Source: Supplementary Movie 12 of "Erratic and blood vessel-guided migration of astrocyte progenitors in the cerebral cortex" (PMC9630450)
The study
The authors label astrocyte progenitors in the mouse cortex by in utero electroporation and film them in brain slices and in living embryos, to learn how they move and settle in the cortex.

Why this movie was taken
It is part of the in vivo imaging, done to see how labelled cells behave in an intact brain rather than in a slice. Flt1-DsRed mouse embryos (DsRed in blood vessel endothelial cells, apparently shown in magenta) were electroporated at E15 with a plasmid system (rDIO) that makes astrocyte progenitors express GFP (green). Two days later (E17) an embryo, still connected to its anaesthetised mother, was imaged by two-photon microscopy through a cranial window. The frames show two views of the same volume: upper panel xy, lower panel xz (depth is z; which edge faces the brain surface is not labelled). Clock in h:mm, 00:00 to 03:50, one frame per minute. No scale bar is visible in the frames shown.

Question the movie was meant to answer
Does the GFP-positive cell change position or shape over time, and if so, in what direction and where relative to the DsRed-labelled vessels?

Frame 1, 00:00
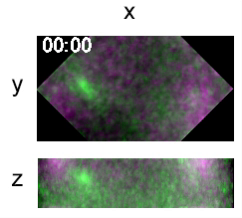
A single astrocyte progenitor sits in the living E17 cortex, apart from the nearest recognisable vessel signal, with no sign yet of whether it is migrating or settled. Around this age, radial glia lining the ventricle are beginning to shift from making neurons to making glia, and their astrocyte-lineage progeny must spread through the cortical wall before they mature and put endfeet on vessels. Endothelial cells, reported here by Flt1-DsRed, are meanwhile building the vascular network. Those vessels could supply a track or attractive signals, as they do for oligodendrocyte precursors in other work. Because the embryo remains attached to its mother, blood flow and oxygen supply should be largely preserved, unlike in a slice, so the film tests whether progenitors move this way in intact tissue.

At the start, GFP fills one elongated cell body in xy that looks compact in xz, so its long axis lies mostly in the imaging plane. Elongation suits a polarised migrating cell, but does not prove movement, and no fine process can be resolved. DsRed is concentrated in two flanking regions toward one depth edge, and the cell lies nearer one of them without clear contact. The diffuse GFP-channel haze is probably background or out-of-focus signal, so thin processes and capillaries could be missed.

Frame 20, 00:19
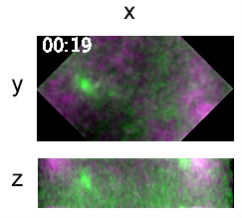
The progenitor stays essentially in place over these 19 minutes but changes shape, so it appears to be reorienting rather than travelling. The GFP-filled body shortens and rounds up in xy within the first few minutes. From about 00:10 it stretches along the depth axis, and by 00:19 it is a tilted, elongated body in xz, where it had been compact. Its centre lies at most slightly farther from the depth edge where DsRed is concentrated, too little to call migration. This fits actin and microtubule remodelling that probes a new direction before the soma follows, but that is a guess: no leading process is resolved, and axial blur or tissue motion could contribute.

The cell has not closed on the nearer vessel region, so vessel guidance remains unsupported here. The first note's "single" cell needs caution: a GFP patch beside the farther DsRed region, faint at the start, is clearer now and may be a second cell or process at the volume's edge.

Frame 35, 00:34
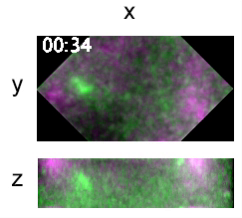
The progenitor keeps remodelling in place, so its stretch along depth by 00:19 now looks like one of several passing shapes rather than a lasting change of direction. Its rounded xy profile lengthens obliquely by about 00:26 while its xz profile becomes broader and more compact. By 00:34 it is tilted in xz again, with most GFP in one lobe and a fainter extension on the other side. That asymmetry could be a soma with a short, thick process, perhaps shaped by cycles of actin-driven protrusion and myosin contraction, but neither nucleus nor cytoskeleton is labelled.

The cell's small sideways shift is matched by the DsRed regions, so it is probably tissue drift rather than migration. The fainter end lies on the side of the DsRed-rich depth edge, but does not reach a vessel, so vessel attraction is still unsupported. The second GFP patch beside the farther vessel region has shrunk, perhaps by retracting or leaving the imaged volume.

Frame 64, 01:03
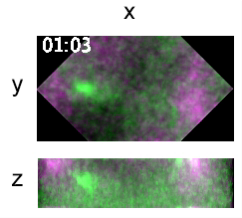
After an hour the progenitor has still not clearly migrated: it keeps changing shape while its body stays about where it was, so it is active but makes almost no net progress. Cortical neurons in slices average roughly 5 to 7 µm per hour in the intermediate zone (PMC3904877), and those moving in fibre cultures average near 50 µm per hour (PMC2440755). An hour nearly in place therefore fits pausing or exploring, though very slow migration is not excluded. Its oblique xy profile broadens by 00:39, resolves by about 00:44 into a bright body with a fainter lobe, then becomes a compact ellipse by 01:03, lying more along x. In xz it ends broad and tilted, with a tapered end toward the DsRed-rich depth edge on the nearer vessel's side, still short of that vessel.

From about 00:44 a faint GFP tail also recurs on the side away from that vessel. It may be a process, leaving the cell without one clear front, but out-of-focus light could mimic it.

The GFP patch beside the farther vessel fluctuates but persists, so my suggestion that it was retracting or leaving now looks weaker.

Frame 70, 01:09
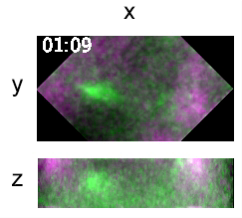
The progenitor now extends away from the nearer vessel and its body follows, the first shift in this film that tissue drift does not easily explain. From about 01:05 the faint tail on that side brightens into a distinct lobe, and by 01:08 to 01:09 it merges with the body into one long, oblique profile in xy. Each frame appears to blend about four minutes, which would exaggerate that length while the cell is moving. The front leads, and the near end tapers and comes forward more slowly, while the brightest GFP shifts the same way in both views and the DsRed regions in xz hold still. That sequence fits cytoplasm flowing into a widening protrusion, probably driven by actin at the front and myosin contraction behind, but nuclear movement cannot be seen.

This supports the tail as part of the cell rather than out-of-focus light. In xz the end that pointed toward the vessel is no longer distinct, which weakens attraction to that vessel. The body has moved about half its resting length since 01:03, so it could still reverse like earlier shape changes.

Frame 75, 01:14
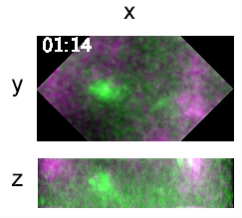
The progenitor now completes a step away from the nearer vessel: its rear pulls in behind the extension seen at 01:09, so that extension has not reversed. The tapered end facing the vessel retracts mostly between 01:09 and 01:12, then nearly holds. In these five minutes the brightest GFP moves the same way in both views by roughly a third to a half of the cell's resting length, while the DsRed regions and the second GFP patch move much less. Added to the shift before 01:09, the body has covered nearly one cell length in about ten minutes. The front led and the rear followed within minutes, which resembles a crawling cycle, probably with myosin contraction and loss of adhesion at the back. Single saltatory steps of cultured cortical neurons last about 2 to 5 minutes on average (PMC2440755), so this move is either slower or made of several steps.

The body becomes more compact, with a faint, ragged front in xy from about 01:12. In xz a small knob remains on the vessel side, perhaps the unfinished rear, and a weak extension slopes away from the DsRed-rich depth edge. That may be a new process, but haze could contribute. One move does not establish sustained migration, and it gives no support for attraction to the nearer vessel.

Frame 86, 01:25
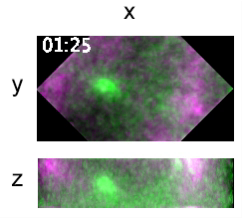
The progenitor keeps the ground gained by its step but does not take a clear second one. The knob on the nearer vessel's side merges into the rounded xz body by 01:16, as expected if it was the unfinished rear. From about 01:18 the cell stretches again, obliquely in xy and away from that vessel, and is longest around 01:20 to 01:21. It then shortens from both ends into a compact ellipse by 01:25.

The front does not hold its new reach this time, and the brightest GFP in xy barely advances along the line of the step. It slides slightly sideways instead, a movement that tissue drift only partly explains. Probably the protrusion failed to anchor firmly enough for contraction to pull the soma forward, but adhesion and myosin are not labelled. In xz the compact body becomes tilted, with its deeper end pointing away from both the nearer vessel and the DsRed-rich depth edge. Its centre shifts slightly that way too, which may reflect GFP redistribution as much as travel. This looks like a pause after one step, and vessel attraction remains unsupported.

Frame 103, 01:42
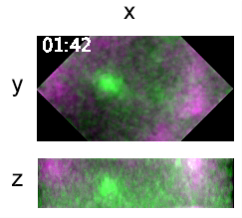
The progenitor stays paused: nearly half an hour after its step ended, it has neither taken a clear second one nor slipped back. It still probes along the same axis. The body broadens by 01:31, and by about 01:34 a short taper points obliquely away from the nearer vessel in xy. That taper is largely gone by 01:39, and the cell is compact again by 01:42. As at 01:20, the likely reading is a protrusion that formed but did not anchor well enough to draw the soma after it, though the weak taper could partly be haze.

In xz the tilt seen at 01:25 is lost as the body becomes broad and irregular, ending with a blunt tip toward the DsRed-rich depth edge, so that tilt was not a lasting change of direction. The cell's slight sideways shift is similar to that of the nearer DsRed region, so tissue drift may explain it. Stop-and-go movement is possible, but one step cannot establish it.

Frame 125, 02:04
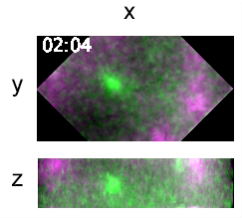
The progenitor probes forward again and this time its body may follow slightly, so the pause could be giving way to a second, smaller advance. Around 01:46 to 01:49 GFP spreads into a dimmer lobe on the side away from the nearer vessel. By 01:57 body and lobe form one oblique profile, with a matching deeper slope in xz at 01:53 to 01:57.

The brightest GFP then edges the same way in both views, while the front shortens. By 02:04 the body is narrower and a faint taper trails on the nearer vessel's side, perhaps a rear not yet withdrawn. The order resembles the 01:05 to 01:14 step, as if this protrusion gripped better than those at 01:20 and 01:34, though adhesion is unlabelled. The gain is only about a fifth of the cell's length, and the DsRed regions also shift slightly in xz, so drift may account for some of it. Repeated probing along this axis suggests lasting polarity, directed away from the nearer vessel; approach to the farther one is too slight to imply attraction.

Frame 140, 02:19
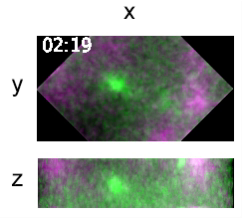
The progenitor holds its small second gain and keeps reaching the same way, but its body advances little further, so the step begun before 02:04 remains unconfirmed. The GFP-filled body is compact at 02:09. From about 02:12 a faint, narrow extension leaves its front obliquely in xy, away from the nearer vessel; it is clearest at 02:14 to 02:16 and only a short taper by 02:19. This renewed probing supports lasting polarity, probably maintained by actin assembly biased to that side, though haze may exaggerate the extension's length.

The brightest GFP shifts slightly forward in both views, but the second GFP patch and farther DsRed region shift similarly in xz, so drift may explain much of it. Faint GFP still trails on the nearer vessel's side, without the clear rear withdrawal of the 01:14 step. The second patch becomes brighter and more compact, as a separate cell or process might if it contracted or moved into focus; no connection to the progenitor is resolved.

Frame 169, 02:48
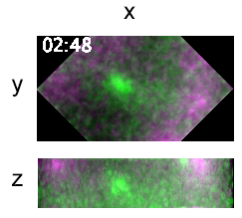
The progenitor gains almost no ground over this half hour but builds another protrusion on the same side, away from the nearer vessel, and may be starting another step. Its body lengthens slightly by 02:29 and is compact and blunt at 02:34. Faint GFP ahead of it around 02:34 to 02:38 is too diffuse to call a process. By 02:43 a distinct small lobe sits at the front of a narrow body, and by 02:48 the two form one broader oblique profile. This resembles the lobe filling that preceded the 01:14 step, probably as cytoplasm enters an actin-built protrusion.

The brightest GFP shifts slightly forward, but both DsRed regions and the second GFP patch shift the same way in xz, so drift may explain about half of it, and no clear rear withdrawal follows yet. In xz the body ends dimmer and ragged, perhaps with GFP spread into short extensions. Repeated protrusion along one axis strengthens the case for lasting polarity, while attraction to either vessel remains unsupported.

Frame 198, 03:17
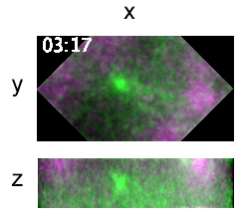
The progenitor does not complete the step it seemed to be starting at 02:48: it probes forward again, then draws in with almost no net gain. A dim extension reaches obliquely from its front, away from the nearer vessel, at 02:58 to 03:02. By 03:07 the body is narrow, with its brightest GFP toward the front and a taper behind, as if cytoplasm had begun to follow. But by 03:17 it is compact in xy, with its brightest part about where it was at 02:48. Probably the protrusion did not anchor well enough to hold the body forward.

In xz the cell ends narrower, with a ragged, possibly forked end toward the DsRed-rich depth edge. Some GFP may therefore have shifted along depth, though haze could shape that outline, and neither vessel is reached. Polarity along the same axis persists better than travel does. The second GFP patch flickers and ends faint, so its earlier brightening was not a lasting change.

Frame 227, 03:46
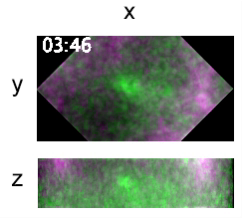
The progenitor makes another small advance away from the nearer vessel, so its polarity now leads to travel again after the failed attempt that ended at 03:17. It stays compact and nearly stationary until about 03:32. By 03:36 to 03:41 its body lengthens obliquely in xy from the front, and by 03:46 the GFP-filled body has moved the same way, most of that shift coming in the last several minutes. The gain is roughly a quarter of the cell's length and larger than the drift of the DsRed regions. The rear edge comes forward by nearly as much. As in the 01:14 step, the probable order is an actin-built protrusion that grips, then contraction that draws the soma after it, though neither is labelled.

The body ends broader, dimmer and uneven, so GFP redistribution or defocus may contribute, and the blending of several minutes into each frame would add to the breadth of a moving cell. In xz the forked end facing the DsRed-rich edge is gone, making it a passing shape. A faint GFP spot ahead of the cell is unconnected and may be haze. The farther vessel remains well out of reach, so attraction is still unsupported.

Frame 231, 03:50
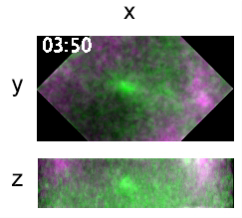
The progenitor ends the film gathering itself in rather than advancing. The broad, uneven GFP body of 03:46 condenses within a minute or two into a narrower, brighter oblique profile. Its front edge draws back slightly, while the brightest GFP stays nearly in place and faint GFP still trails on the nearer vessel's side. Probably the front relaxed or contracted after its latest reach, though refocusing could add to the brightening. The body keeps most of the 03:46 advance, so that advance was more than a temporary spread. The GFP spot ahead has faded into the haze, so it was probably not a process.

Over nearly four hours this cell changes shape almost continuously but changes position mainly in bursts. Measured against both vessels, it gains about one and a half to two cell lengths, away from the nearer vessel, and about half of that comes in the ten minutes or so before 01:14. It makes no visible contact with either vessel. That suggests irregular, stop-and-go motility with a lasting direction, but one cell cannot show whether vessels guide progenitors in general.

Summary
In the late embryonic cortex, astrocyte progenitors spread through the wall while endothelial cells build the vascular network. One GFP-positive progenitor here alternates probing with short advances. From 00:00 to 01:03 it rounds, lengthens and tilts with little net movement. Between about 01:03 and 01:14 a lobe fills on the side away from the nearer DsRed region, the GFP-filled body shifts into it and the rear follows. The body covers nearly one cell length in these ten minutes or so while both DsRed regions hardly move. That order suggests adhesive crawling, probably driven by actin and myosin, which are unlabelled. Each frame appears to blend about four minutes, so the fine order of front and rear is less certain than the displacement. After 01:42 protrusions recur on the same side and the cell gains about another half length relative to the vessels; over a third of its apparent shift in that period is tissue drift. The net gain, relative to vessels, is about one and a half to two cell lengths, roughly half of it in that single episode.

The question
The movie answers the question partly. The GFP-positive cell clearly changes both shape and position. Its main move, complete by 01:14, is away from the nearer DsRed region and slightly away from the DsRed-rich depth edge. The small depth gain has partly reversed by 03:50. At 00:00 the cell lies near one DsRed region; by 03:50 its distance from it has more than doubled, and it sits almost midway between the two, without visible contact with either. It approaches the farther one, but this cannot distinguish attraction, repulsion from the nearer one or a chance direction. In another movie of the study (Supplementary Movie 8) GFP-filled cells lie along DsRed-lined vessels; this cell does not, so its movement here is not seen to use a vessel as a track. Because the brain-surface edge is unmarked, I cannot say whether the cell moved toward the pia.

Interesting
First, the progenitor puts out protrusions repeatedly on one side, yet only the one at 01:05 to 01:14 moves the body far. Adhesion or contraction, rather than protrusion, may limit travel. Confidence is moderate for the pattern and low for the cause. Filming actin, nuclear and membrane reporters with integrin or myosin perturbation would test it, and a nuclear label would rule out a brightening neighbour.

Second, a GFP patch beside the farther DsRed region flickers and fades late but keeps nearly the same distance from it throughout, while that region drifts. It could be a settled perivascular cell or process. Its constant offset from the DsRed peak makes channel bleed-through alone unlikely. Confidence is low, since it lies at the volume's edge. Deeper imaging, then staining for astrocyte and endfoot markers, would tell.

Third, a DsRed region at the lateral xy margin is barely above its surroundings at 00:00, brightens gradually, mostly between about 01:05 and 02:15, and persists. It could be vessel growth, tissue shifting into the volume or a change of focus, since the farther DsRed region also brightens for part of that time. Confidence is low. A wider field with a perfused dye would separate them.

